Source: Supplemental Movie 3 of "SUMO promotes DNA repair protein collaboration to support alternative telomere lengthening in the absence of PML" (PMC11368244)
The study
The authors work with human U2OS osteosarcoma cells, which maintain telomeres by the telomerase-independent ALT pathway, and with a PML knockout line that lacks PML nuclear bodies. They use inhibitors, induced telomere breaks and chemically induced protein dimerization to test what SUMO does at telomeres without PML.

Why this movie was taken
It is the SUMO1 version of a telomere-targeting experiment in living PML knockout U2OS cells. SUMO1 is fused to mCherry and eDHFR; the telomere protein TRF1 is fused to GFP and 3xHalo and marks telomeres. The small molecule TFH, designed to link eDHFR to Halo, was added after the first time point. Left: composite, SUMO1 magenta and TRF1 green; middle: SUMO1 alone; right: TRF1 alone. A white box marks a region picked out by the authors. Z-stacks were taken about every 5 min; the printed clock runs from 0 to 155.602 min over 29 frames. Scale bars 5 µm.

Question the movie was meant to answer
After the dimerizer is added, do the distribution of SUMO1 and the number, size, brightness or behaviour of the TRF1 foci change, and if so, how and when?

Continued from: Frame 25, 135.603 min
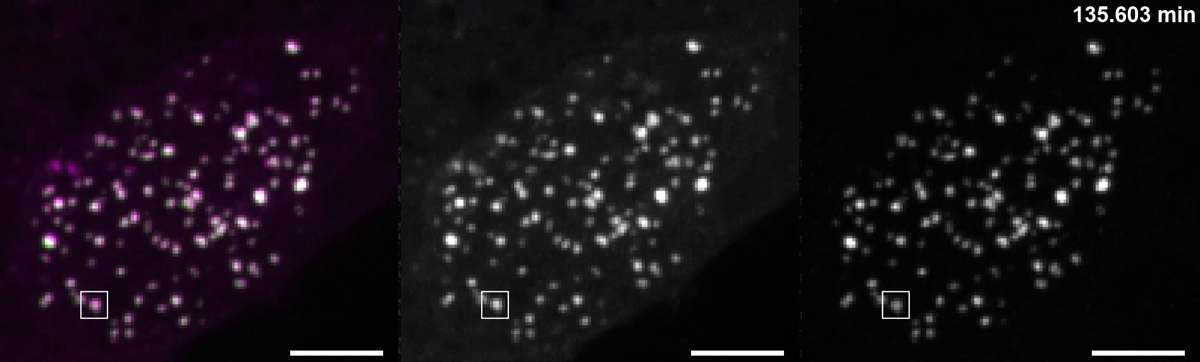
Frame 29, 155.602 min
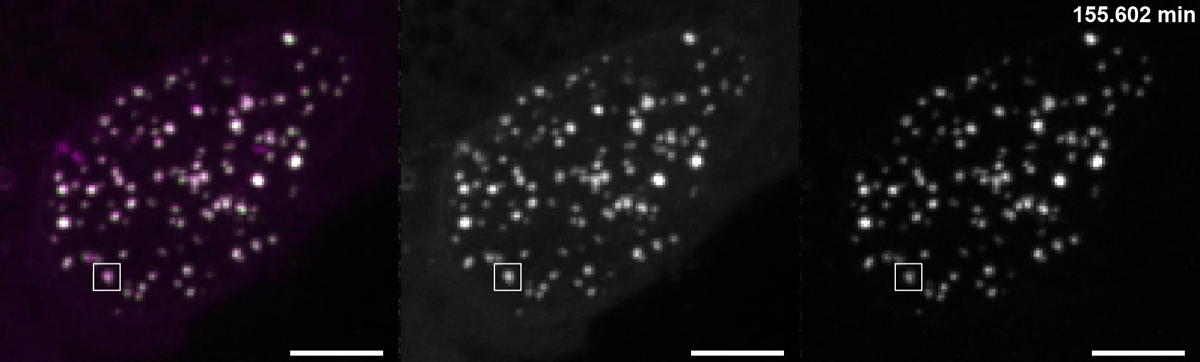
The array ends as it has behaved throughout: SUMO1-coated telomeres join locally and release, without nucleus-wide coalescence. Most keep their neighbours to 151 minutes, then much of the array shifts in one step as the nucleus moves or changes shape, its lower end drawing inward. Regroupings in the last frame may therefore partly reflect a new view in depth. In that frame the central pair and its fainter neighbours form a branched, touching assembly and the chain below bends into an arch, both with separate peaks, while the touching bright pair in the upper nucleus stands apart.

The boxed focus stays single, over an hour after its parts became indistinguishable, the best case for local joining. It is SUMO1-rich relative to TRF1, and the patch reaching toward it now stands clear.

TRF1-free SUMO1 bodies persist. Tethering thus loads SUMO1 quickly without PML; weak SUMO1-SIM bridging may aid rare mergers, but without an untethered control, chance contact remains possible.

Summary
These PML-knockout U2OS cells maintain telomeres by ALT. TFH is designed to bridge eDHFR-SUMO1 to Halo-TRF1, placing SUMO1 on telomeres without the PML scaffold. At 0 min, SUMO1 was mostly diffuse, with a few bodies beside telomeres rather than on them. By 18 min it matched TRF1 almost focus for focus and the nucleoplasm had dimmed by about a quarter, so the tether probably captured the mobile pool. Loading was fast at first, then slow: the SUMO1-to-TRF1 ratio at foci was near 60% of its later level at 18 min, 75% at 28 min and 95% at 58 min, levelling off at about 75 to 80 min.

The coated telomeres made local contacts from about 30 min, but most were reversible: the bright bar closed, then opened by 88 min, and members left and rejoined the central group. One pair low in the nucleus approached from about 1 µm to 0.7 µm between 63 and 73 min, became one focus by 88 min and stayed single to 155 min. Weak SUMO1-SIM bridging could aid such joining, but constrained chromatin motion could explain most contacts. The array remained dispersed.

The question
The movie answers partly. SUMO1 redistribution is clear: separate at 0 min, on nearly every TRF1 focus by 18 min and still there at 155 min. The number of resolved TRF1 foci does not fall (roughly 95 to 120 throughout), and neither the typical nor the largest foci grow. Bleaching, saturation and depth changes prevent firm conclusions about brightness.

Behaviour changes locally. The boxed focus, which the authors label a telomere fusion, is the one good candidate: on joining it gained about a third in SUMO1 and a sixth in TRF1, roughly what a dim partner would add. At 62, 88 and 116 min other contacts release. SUMO1 loading therefore precedes, and does not enforce, joining.

Companion movies, one cell each, help. With SUMO3 tethered, the largest TRF1 foci grow by about half in area; with the SIM-interaction mutant of SUMO3, foci neither grow nor fall in number. By these nucleus-wide measures the SUMO1 cell looks more like the mutant, although display saturation affects the SUMO3 sizes. In unmodified U2OS cells telomeres rarely meet, with one possible coalescence in 60 cells over an hour (PMC8988007), so even one merger is notable. One event without a matched SUMO1 mutant cannot show that SUMO1 caused it.

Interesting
1. SUMO1 bodies without detectable TRF1 persist near the nuclear edge from 0 to 155 min. They lose about 40% of their SUMO1 signal by 18 min, then stay fairly steady, and another becomes visible in the interior by 43 min. They may be PML-independent SUMO assemblies or reporter aggregates. Their persistence is fairly certain, their identity unknown. Staining for endogenous SUMO1 and candidate partners, photobleaching recovery and a SUMO E1 inhibitor would help separate these.

2. The boxed focus is SUMO1-rich relative to TRF1, around the top tenth of foci in most frames, and both its parts already tended that way before joining. SUMO1 beyond the direct tether, through SIM-containing partners or conjugates, might favour fusion. Confidence is low, because dim TRF1 affects the ratio. Bleach-corrected ratios in many fusing and non-fusing pairs, repeated with SIM-binding-deficient SUMO1, would test this.

3. Coated telomeres exchange partners within about ten minutes, as when one left the central group by 116 min and touched the chain below by 126. Adhesion may be too weak to overcome chromatin anchoring. Confidence is moderate for exchange, low for cause. Faster three-dimensional tracking with and without TFH would compare contact lifetimes.

